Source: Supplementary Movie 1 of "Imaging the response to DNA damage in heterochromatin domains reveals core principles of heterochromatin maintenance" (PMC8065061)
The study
The authors use a 266 nm UVC laser coupled to a confocal microscope to damage chosen pericentric heterochromatin domains in living mouse fibroblasts, and follow how these domains respond.

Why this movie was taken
It is part of the basic description of the response to UVC in heterochromatin. The cells are NIH/3T3 mouse embryonic fibroblasts, whose pericentric heterochromatin clusters into chromocenters. They stably express GFP-tagged human DDB2, a UV damage sensor that mouse fibroblasts make at very low levels; the GFP is not shown here. The single greyscale channel is Hoechst 33258, a live DNA stain; chromocenters appear as bright spots in the nucleus. The superimposed white arrowhead points to the laser irradiation site. There is one panel, with 12 images 2 min apart, covering the first 22 min after local damage. Whether the first image was taken just before or just after the laser pulse is not stated. No scale is given.

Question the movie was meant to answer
Does the Hoechst-stained heterochromatin at the irradiated site change in the minutes after UVC damage, and if so, how and when, compared with the other chromocenters?

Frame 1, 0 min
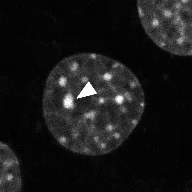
This is the interphase nucleus of a mouse fibroblast, which gathers the pericentric DNA of several chromosomes into compact chromocenters. In mouse cells these domains are built on AT-rich major satellite repeats that carry histone H3K9 trimethylation and HP1. Other work in mouse fibroblasts found that their size and compaction do not depend on HP1, and suggested that bridging and self-association of the repeats hold them collapsed (PMC7163299). Hoechst prefers AT-rich DNA, so the brightness of a chromocenter reflects its satellite sequence as well as how tightly that DNA is packed.

UVC links neighbouring pyrimidines into photoproducts. DDB2 recognises these lesions and recruits nucleotide excision repair, and in other work its binding also triggers local chromatin unfolding (PMC8629891). The experiment asks whether dense heterochromatin loosens when it must be repaired, with the undamaged chromocenters of the same nucleus as internal controls.

At this moment the targeted chromocenter is still condensed: it is the largest bright domain, about twice the area of the next brightest, slightly elongated, and stands out sharply from the dimmer euchromatin. It may be two fused clusters. Roughly twenty other chromocenters lie through the interior and against the nuclear envelope, and the smooth nuclear outline gives no sign of mitosis or apoptosis. The Hoechst-poor area beside the target is probably a nucleolus. If the pulse has already been delivered, its lesions have not yet visibly disrupted this domain.

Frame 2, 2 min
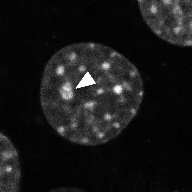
The irradiated chromocenter has begun to decompact: within two minutes it has become wider and longer, while its Hoechst signal has dropped from near-uniform brightness to a dimmer, mottled texture with two brighter lobes and a duller zone between them. The same satellite DNA is probably spread over a larger area, with looser regions opening between fibres that remain dense. Its summed signal has not fallen although its centre has dimmed by more than a quarter, so spreading explains the loss of brightness better than bleaching of the dye.

The response is local. The other large chromocenter across the nucleus stays compact and bright, and the remaining domains keep their sizes and relative positions, which argues against a focus change or whole-nucleus swelling.

Such speed fits early damage recognition. DDB2 binding to photoproducts may be loosening nucleosome packing here, as it does in other work (PMC8629891), though DDB2 is not visible in this channel. The domain keeps a clear border, so it is expanding rather than dispersing into the surrounding euchromatin.

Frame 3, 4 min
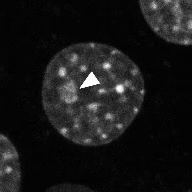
The damaged chromocenter is decompacting further and faster than in the first interval. Its satellite chromatin now fills an area roughly one and a half times larger than at 2 min, and its Hoechst signal has fallen from among the brightest in the nucleus to, on average, about twice that of the surrounding euchromatin. Neighbouring chromocenters keep their size and brightness although the whole nucleus has drifted slightly, so the trigger still acts only within the irradiated domain.

Bleaching by a brief pulse would appear at once and would lower the summed signal. Here the sum over the domain is kept while its peak falls, so the dimming that accompanies growth points to chromatin unfolding. The loosening is uneven: a denser crescent persists at one end, a looser zone runs through the middle, and the side facing the nearest nuclear edge now grades into euchromatin, so the clear border noted earlier is weakening.

DDB2 accumulating on lesions could be sustaining this opening, perhaps with ATP-dependent remodelers as proposed in other work (PMC8629891), until the compacted fibres swell apart. That would give later repair factors such as XPC and TFIIH more room to reach the photoproducts, though none is visible here.

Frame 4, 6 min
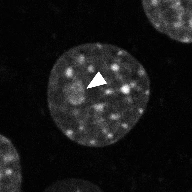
The damaged chromocenter has almost stopped expanding but is still loosening: at a fixed contour it gains only about 5% in area, after growing by roughly 40% between 2 and 4 min. Its Hoechst signal falls by about a tenth to a fifth through the middle and at both ends. The denser crescent dims along with the rest and remains the densest part, so even the more resistant satellite chromatin is probably unfolding, without catching up with the middle.

The domain swells without scattering. It remains a single body at nearly twice the euchromatin level, and its side facing the presumed nucleolus keeps a fairly clear edge. Links between satellite fibres may hold it together while nucleosome packing loosens; candidates from other work are heterochromatin bridging, self-association of the repeats (PMC7163299) and the satellite-binding protein HMGA1 (PMC5957525). The slowing could mean that most accessible lesions have already been bound by DDB2, or that these links and the surrounding chromatin resist further swelling.

Undamaged chromocenters keep their brightness and arrangement as the nucleus drifts, which argues against general dye bleaching during imaging. The summed signal of the damaged domain is now about a tenth lower, so some of its DNA may have spread out of the optical plane.

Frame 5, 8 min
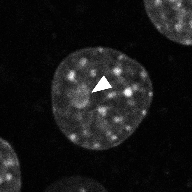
The damaged chromocenter has stopped expanding measurably and is loosening only slightly more. Its outline is close to that at 6 min, and its average Hoechst signal is unchanged at nearly twice the euchromatin level, while the middle dims a little and the side facing the nearest nuclear edge grades into the euchromatin. Most of the visible decompaction therefore came in the first six minutes, with the largest step before 4 min.

The satellite chromatin is not unfolding evenly: a denser rim persists at one end and along the side facing the presumed nucleolus. That rim may have received fewer lesions, or the neighbouring nucleolus may limit swelling there; this channel cannot separate the two.

The plateau suggests a balance between opening forces, perhaps DDB2-driven, and the links that still hold the domain together. Nothing indicates recompaction yet. Undamaged chromocenters stay compact and keep their arrangement as the nucleus drifts and its outline changes slightly, so the loosening remains confined to the irradiated domain.

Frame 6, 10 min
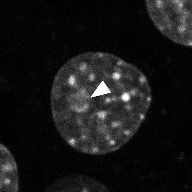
The damaged chromocenter has stopped growing, but the satellite chromatin inside it is still loosening unevenly. Its overall extent is about the same as at 8 min, while the looser zone through its middle has faded a little further, to about 1.6 times the euchromatin level. The denser crescent at one end has not brightened, but it stands out more against this middle, with a fainter patch at the other end. This deepens the two-lobed pattern present since 2 min.

The rim beside the presumed nucleolus has faded although the border there has not advanced. Its earlier density therefore need not mean that the nucleolus was pressing on it. The crescent more likely marks satellite DNA that received fewer lesions, or a cluster less exposed to the laser; if the target was two fused clusters, one may have unfolded less. DDB2-driven opening could therefore be continuing where damage is densest, without pushing the border outward.

The other chromocenters stay bright and compact. One small neighbour now resolves into two spots, probably through slight rotation or a focus shift. Recompaction of the domain is not evident.

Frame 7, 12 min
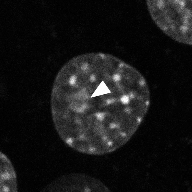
The damaged chromocenter is holding in its open state: its extent is about the same as at 10 min, and its average Hoechst signal stays close to twice that of the surrounding euchromatin, so much of the satellite DNA is still concentrated here. The crescent at one end looks less sharply drawn, but that end is as dense as before, so this interval gives no sign that the most resistant chromatin is yielding. The small neighbour that had resolved into two spots now looks like one elongated spot again, so slight rotation or a focus shift probably separated it at 10 min.

The looser zone between the two denser ends is now at its clearest. The same division has been visible since 2 min, which fits either two fused clusters or heavier damage at the centre, without deciding between them.

Opening and cohesion therefore seem close to balance. Continued DDB2 binding or repair activity could be keeping the fibres loose, while surviving links between fibres probably prevent dispersal. The undamaged chromocenters remain compact, and the target shows no recompaction six minutes after its main expansion ended.

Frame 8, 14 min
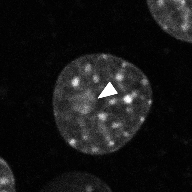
The damaged chromocenter stays open, and its denser ends have loosened slightly within a nearly unchanged outline. The crescent has softened into a smaller, diffuse patch at the same end, and the lobe at the opposite end has dimmed too. The zone between them keeps about the same density, so the contrast falls because the lobes fade rather than because the middle refills. The two-lobed pattern itself remains, as it has since 2 min.

The loosened fibres are probably relaxing inside the domain, although a slight focus change could also smooth its texture. Either way, the satellite DNA neither scatters into the euchromatin nor returns to a compact focus, and its average signal is still about 1.8 times that of the euchromatin. Surviving links between fibres probably still hold it together, while bound damage sensors or ongoing repair could keep it from repacking; neither is visible in this channel.

Undamaged chromocenters remain compact and bright as the nucleus drifts, so the open state is still confined to the irradiated domain, about eight minutes after the main expansion ended.

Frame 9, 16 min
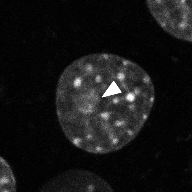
The damaged chromocenter remains decompacted, with little change over this interval. Its satellite chromatin covers about the same area as at 14 min at an unchanged average density, grading into the euchromatin on the side facing the nearest nuclear edge. A small, diffuse denser patch persists at the same end that has stayed densest since 4 min. That persistence through repeated drift of the nucleus suggests this end was less damaged or is held together more tightly, rather than being a focus artefact.

Ten minutes after the main expansion ended, the domain has neither dispersed nor begun to recompact. In other work, cyclobutane pyrimidine dimers are repaired more slowly in heterochromatin than in euchromatin (PMC8629891), so most of them are probably still present, and the open state may last as long as damage sensors or repair factors occupy them. The undamaged chromocenters keep their compaction and arrangement as the nucleus drifts, so the loosening has not spread.

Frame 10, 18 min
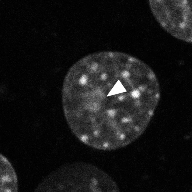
The damaged chromocenter remains open, and its densest region is loosening or spreading. The patch that has marked the same end since 4 min is fainter and softer than at 16 min and now differs little from the opposite end, with a looser zone still between them. On average the satellite chromatin stays about 1.75 times brighter than the euchromatin. The domain's extent has barely changed, so this is redistribution within it rather than renewed expansion.

If this end received fewer lesions, its fibres may be yielding late as neighbouring chromatin unfolds and the links between them weaken. The brightest undamaged chromocenters are as sharp and bright as before, so a focus shift is a less likely cause, but the change is small and therefore suggestive only.

The other chromocenters stay compact while the nucleus drifts and narrows slightly. The satellite DNA has still not dispersed, which suggests that whatever holds the domain together does not require tight packing. Self-association of the repeats or bridging by satellite-binding proteins such as HMGA1, which bundles pericentric satellite DNA in other work (PMC5957525), could do this. Recompaction has still not begun.

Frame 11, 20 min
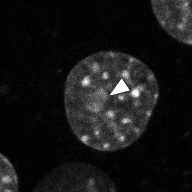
The damaged chromocenter remains open and shows no clear further loosening. Its satellite chromatin still forms one broad body of about the same extent and the same average brightness as at 18 min, about 1.75 times the euchromatin level, with both ends denser than the middle. There is no sign of recompaction. The end that was densest until 16 min has not recovered, so its fading at 18 min has lasted through a second interval and was probably not a brief focus effect.

The nucleus is narrowing while it drifts: it has lost about a tenth of its cross-section since 6 min with its total Hoechst signal unchanged, so the euchromatin looks slightly brighter. The narrowing brings the damaged domain nearer to the chromocenters across the presumed nucleolus, yet the domain keeps its form, so the loosened satellite DNA still behaves as one body, probably through residual links between fibres. The undamaged chromocenters stay compact. The stable state about fourteen minutes after the main expansion ended fits fast opening followed by slow repair, with lesions probably still present, although neither lesions nor repair factors are visible here.

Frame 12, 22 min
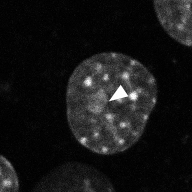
The damaged chromocenter ends the movie still decompacted, with no clear change since 20 min. Its satellite chromatin remains a single broad body of similar extent, about 1.75 times as bright as the euchromatin, with two ends of similar density and a looser zone between them. The end that was densest from 4 to 16 min no longer stands out from the other, so part of the early unevenness has been lost.

Undamaged chromocenters remain compact while the nucleus narrows further and dents slightly on the side away from the target, so even after 22 minutes the decompaction is confined to the irradiated domain. The nucleus keeps its total Hoechst signal and shrinks in cross-section, which rules out general dye loss or whole-nucleus swelling as explanations.

The domain therefore did most of its expanding within about four minutes and nearly all within six, then loosened a little inside a nearly fixed border before settling. Such fast opening fits a process tied to damage recognition, probably involving DDB2, while the long plateau suggests that lesions or bound repair factors still prevent repacking. Its persistence as one body implies residual cohesion, but this channel cannot identify the links. No recompaction has begun.

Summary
Mouse fibroblasts pack AT-rich satellite DNA into dense chromocenters, which Hoechst marks brightly. UVC puts photoproducts into one of them. DDB2 recognises such lesions and in other work triggers chromatin unfolding (PMC8629891), but it is not visible here. At 0 min the targeted chromocenter was compact and the largest bright domain. By 2 min it had widened and dimmed. Its largest expansion came between 2 and 4 min, and by 6 min it had roughly doubled in area at a fixed contour and fallen from about three times to nearly twice the euchromatin signal. From 6 min its border changed little while its interior faded slightly and unevenly, leaving a denser patch at one end until about 16 min. From 16 to 22 min it remained a coherent body at about 1.75 times the euchromatin signal, with two denser ends, and neither dispersed nor recompacted. The other chromocenters stayed compact. Fast opening followed by a plateau fits lesion recognition loosening nucleosome packing, with residual links holding the domain together. Both explanations are inferred.

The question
Yes. The irradiated chromocenter decompacts: it enlarges and loses Hoechst intensity within 2 min, does most of its expanding by 4 min and nearly all by 6 min, and stays open to 22 min. The 0 and 6 min frames show the change best, and 12, 16 and 22 min show its persistence. Undamaged chromocenters in the same nucleus stay compact, so the response is local. The summed Hoechst signal over the domain does not fall during the first 4 min, so the early dimming is mostly spreading rather than bleaching; it is about a tenth lower from 6 min, which could be spread out of the plane or some dye loss. The movie answers clearly whether, how and roughly when this domain changes. It answers only partly beyond that: this is one cell, pulse timing is uncertain, and there is no mock-irradiated domain. It does not show that DDB2 causes the opening. Recompaction lies outside its 22 min; in the study's companion 12 h movie, another irradiated chromocenter, imaged before UVC, is enlarged at 8 min and returns close to its starting size only after many hours.

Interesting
The decompacted domain stays in one piece. Satellite fibres may be held by links that do not need tight packing. The cohesion is clear in this plane; its cause is a guess. HP1 is a weaker candidate than it seems, because chromocenter size and compaction in mouse fibroblasts do not depend on it (PMC7163299); self-association of the repeats or bundling by HMGA1 (PMC5957525) are alternatives. Test by depleting HMGA1, HP1α or SUV39H1/2 before damage and measuring spread in three dimensions.

The domain shows two denser ends with a looser middle from 2 min to the end, and one end is clearly denser from 4 to 16 min before the two become alike. The pattern may reflect heavier damage at the centre or two fused clusters. Confidence is moderate that it is real, low on its cause. Test by fixing cells soon after the pulse and comparing cyclobutane pyrimidine dimer staining with Hoechst and H3K9me3, and by varying the laser position.

The nucleus narrows by about a tenth, mainly after 6 min, with a slight dent in the side away from the target at the end. Its total Hoechst signal is unchanged, so the euchromatin brightens a little and the damaged domain comes nearer to chromocenters across the presumed nucleolus. This could be cell movement, rotation or a mechanical effect of damage; confidence in any link to damage is low. Test with three-dimensional imaging of lamin-labelled nuclei, comparing irradiated and mock-irradiated cells.

